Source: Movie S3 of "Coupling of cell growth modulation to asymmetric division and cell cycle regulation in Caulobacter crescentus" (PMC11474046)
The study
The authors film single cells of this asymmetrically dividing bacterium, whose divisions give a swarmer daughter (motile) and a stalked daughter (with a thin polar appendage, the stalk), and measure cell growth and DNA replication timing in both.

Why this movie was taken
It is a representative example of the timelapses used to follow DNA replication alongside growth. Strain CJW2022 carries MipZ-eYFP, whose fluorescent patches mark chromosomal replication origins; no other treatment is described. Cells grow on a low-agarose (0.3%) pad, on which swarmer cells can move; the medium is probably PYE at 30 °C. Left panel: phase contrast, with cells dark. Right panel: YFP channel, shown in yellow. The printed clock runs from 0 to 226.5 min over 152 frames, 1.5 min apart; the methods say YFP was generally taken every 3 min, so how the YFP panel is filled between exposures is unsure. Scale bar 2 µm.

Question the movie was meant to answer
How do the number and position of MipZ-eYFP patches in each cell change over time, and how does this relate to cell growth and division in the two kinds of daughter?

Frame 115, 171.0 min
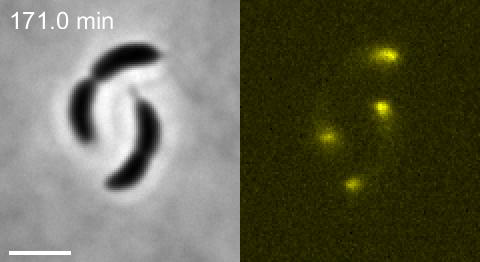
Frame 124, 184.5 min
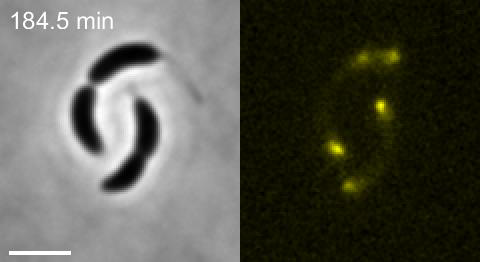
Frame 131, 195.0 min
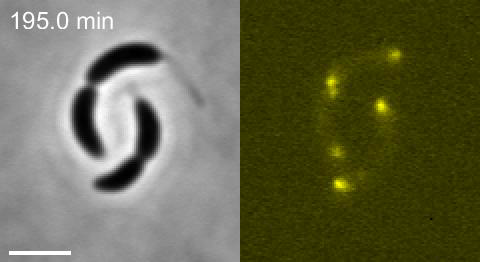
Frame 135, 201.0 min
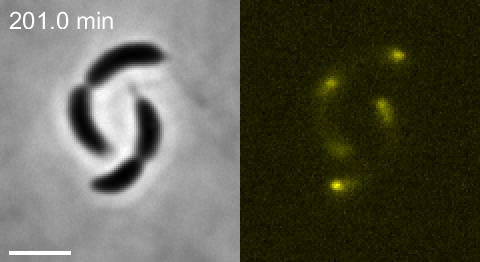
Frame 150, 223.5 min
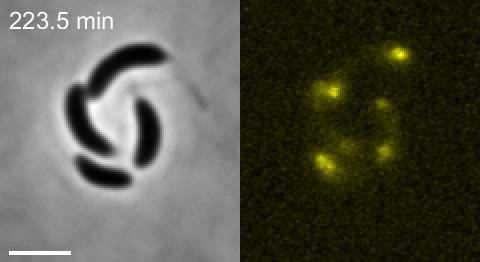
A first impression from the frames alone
Prospective swarmer separates and transports an origin copy before visible detachment. Seen: its single MipZ-eYFP patch at 184.5 min becomes two about 0.5 µm apart by 186 min and 1.2 µm apart by 189 min. By 192 min one copy is beside the neck, while the compartment is still linked. Established: the swarmer daughter normally holds replication back through CtrA until it differentiates. Inference: either G1 starts at cytoplasmic isolation, well before the link is cut, or this compartment had little or no G1. It trailed its stalked neighbour by only about 9 min, against 27 min one division earlier, so the swarmer delay varies within one lineage. Detachment would then be a poor zero point for timing G1.

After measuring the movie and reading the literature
Swarmer-side origin splits before visible cell separation
In one crowded Caulobacter division, the swarmer-side half moved apart two copies of its DNA start point about 15 minutes after the waist became deep and before any visible parting; whether the cells were still physically joined cannot be told, and the short waiting time fits what the paper already describes.

The decisive test could not be run: nothing in this movie marks cytoplasmic isolation, the envelope link, the replisome or cell fate. What follows concerns one division.

Caulobacter division gives a stalked daughter that replicates early and a swarmer that waits in G1. In the second division of the older stalked cell, the swarmer side segregates its MipZ-marked origin while still touching its sister. The pixels show one patch at 183 min, two 0.52 µm apart at 186 min and two 1.19 µm apart at 189 min; by 192 min one lies at the neck. The crossing is continuous. The swarmer side trails its sister by about 9 min, against 24-27 min one division earlier, where the split followed detachment. So 1 of 2 scorable swarmer compartments behaves this way; the third is blurred by motion.

Was the pair still joined? The evidence is divided. From the moment the neck reaches 0.4 of background, 8 of 9 unobstructed divisions parted within 6-15 min and one took 37.5 min. Here the split comes at 15-16.5 min, when most cells have parted, and the neck is brightest at 184.5-186 min, then darkens. A cut hidden by crowding is plausible. Against it, the two poles stay end to end until 204 min and slide past each other only from 205.5 min. In controls, overlap stayed negative until parting in 8 of 9. Sliding therefore cannot date a cut to 186 min, and the reader's "still linked" may be right. I put this at about 40%.

The reader's first inference, that G1 starts at isolation and detachment is a poor zero, is the source paper's own conclusion (Fig. 3), and this movie adds one consistent example. The alternative, little or no G1, is not supported: counted from the deep neck, G1 is about 15-20 min, short but present in Fig. 3C. Neck depth is only a stand-in for cytokinesis. Swarmer variability is plotted too (Figs 2C, 3C).

What the paper does not show is a swarmer-side example: Fig. 3A is stalked, and 0 of 107 swarmers in Fig. 2C start before separation. Figs 1, 4, S2, S3 and S4 do not show one, nor did ten searches of open papers. The companion movies have no fluorescence. This is at most a single new instance of a known kind. Testing it needs an envelope-continuity marker with a cytoplasmic-isolation marker in many uncrowded divisions.

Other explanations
1. The swarmer side replicates while a real envelope link persists (about 45%; this is the novel case). For: touching, end-to-end poles until 204 min; one S2 division linked 37.5 min. Against: neck peak at 184.5-186 min; 8 of 9 controls parted by 15 min; 0 of 107 swarmers in Fig. 2C have no G1 by separation.
2. Little or no G1, or lost swarmer fate (about 7%). For: lag of only 9 min behind its sister. Against: about 15-20 min from the deep neck, low but present in Fig. 3C. No fate marker, so identity is untested.
3. Second MipZ patch without an origin, or glow from the stalked neighbour (about 3%). Against: split at the free pole and continuous crossing, as in Fig. 2A; MipZ is recruited by ParB/parS complexes. The 192 min neck patch alone would be ambiguous; the 186 and 189 min positions are not. No replisome label, so replication itself is inferred.
4. Display or splice artefact (<1%): held pairs shift timing by 1.5 min; display scaling varies, so intensities are not compared across frames.

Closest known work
Nearest: PMC11474046 (source, opened). Same strain and movie; G1 from cytokinesis, variable swarmer G1, origin duplication before separation in the stalked progeny. Left as new: one swarmer-side example before visible separation.
PMC3355305 (opened, passages): MipZ recruited by ParB/parS origins; supports the marker, no such timing.
PMC9568603 (opened, passages): predivisional flagellar rotation lasts 40 s to 3 min before cells part; swarmer described as replication-inert on release; no origin tracking.
PMC6667618 (opened, passages): CtrA~P asymmetry and new-pole initiation when it is lost; a perturbed system.
PMC7010744, PMC10790692, PMC12186491 (abstracts only): G1/S timing control in swarmers.

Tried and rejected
My first reading, that late pole sliding supports a cut at the time of the split, did not survive a control. In linked pairs the overlap stays negative until parting in 8 of 9 divisions (the exception, S1a, goes positive for its last 3 touching frames), and in D2 it stays negative until 204 min. Sliding thus says nothing about 186 min.
1D peak finding missed polar patches, replaced by 2D peaks. Checks failed on errors and were replaced. D3 swarmer side at 222-225 min shows two lobes, but the signal falls outside the phase outline (motion), so it was not counted. S1c was dropped because a swimming cell collided with it. Neck angle (48° rising to about 72°) has no linked control. All ten literature searches found no report of swarmer-side origin segregation before separation; the index covers open papers only.

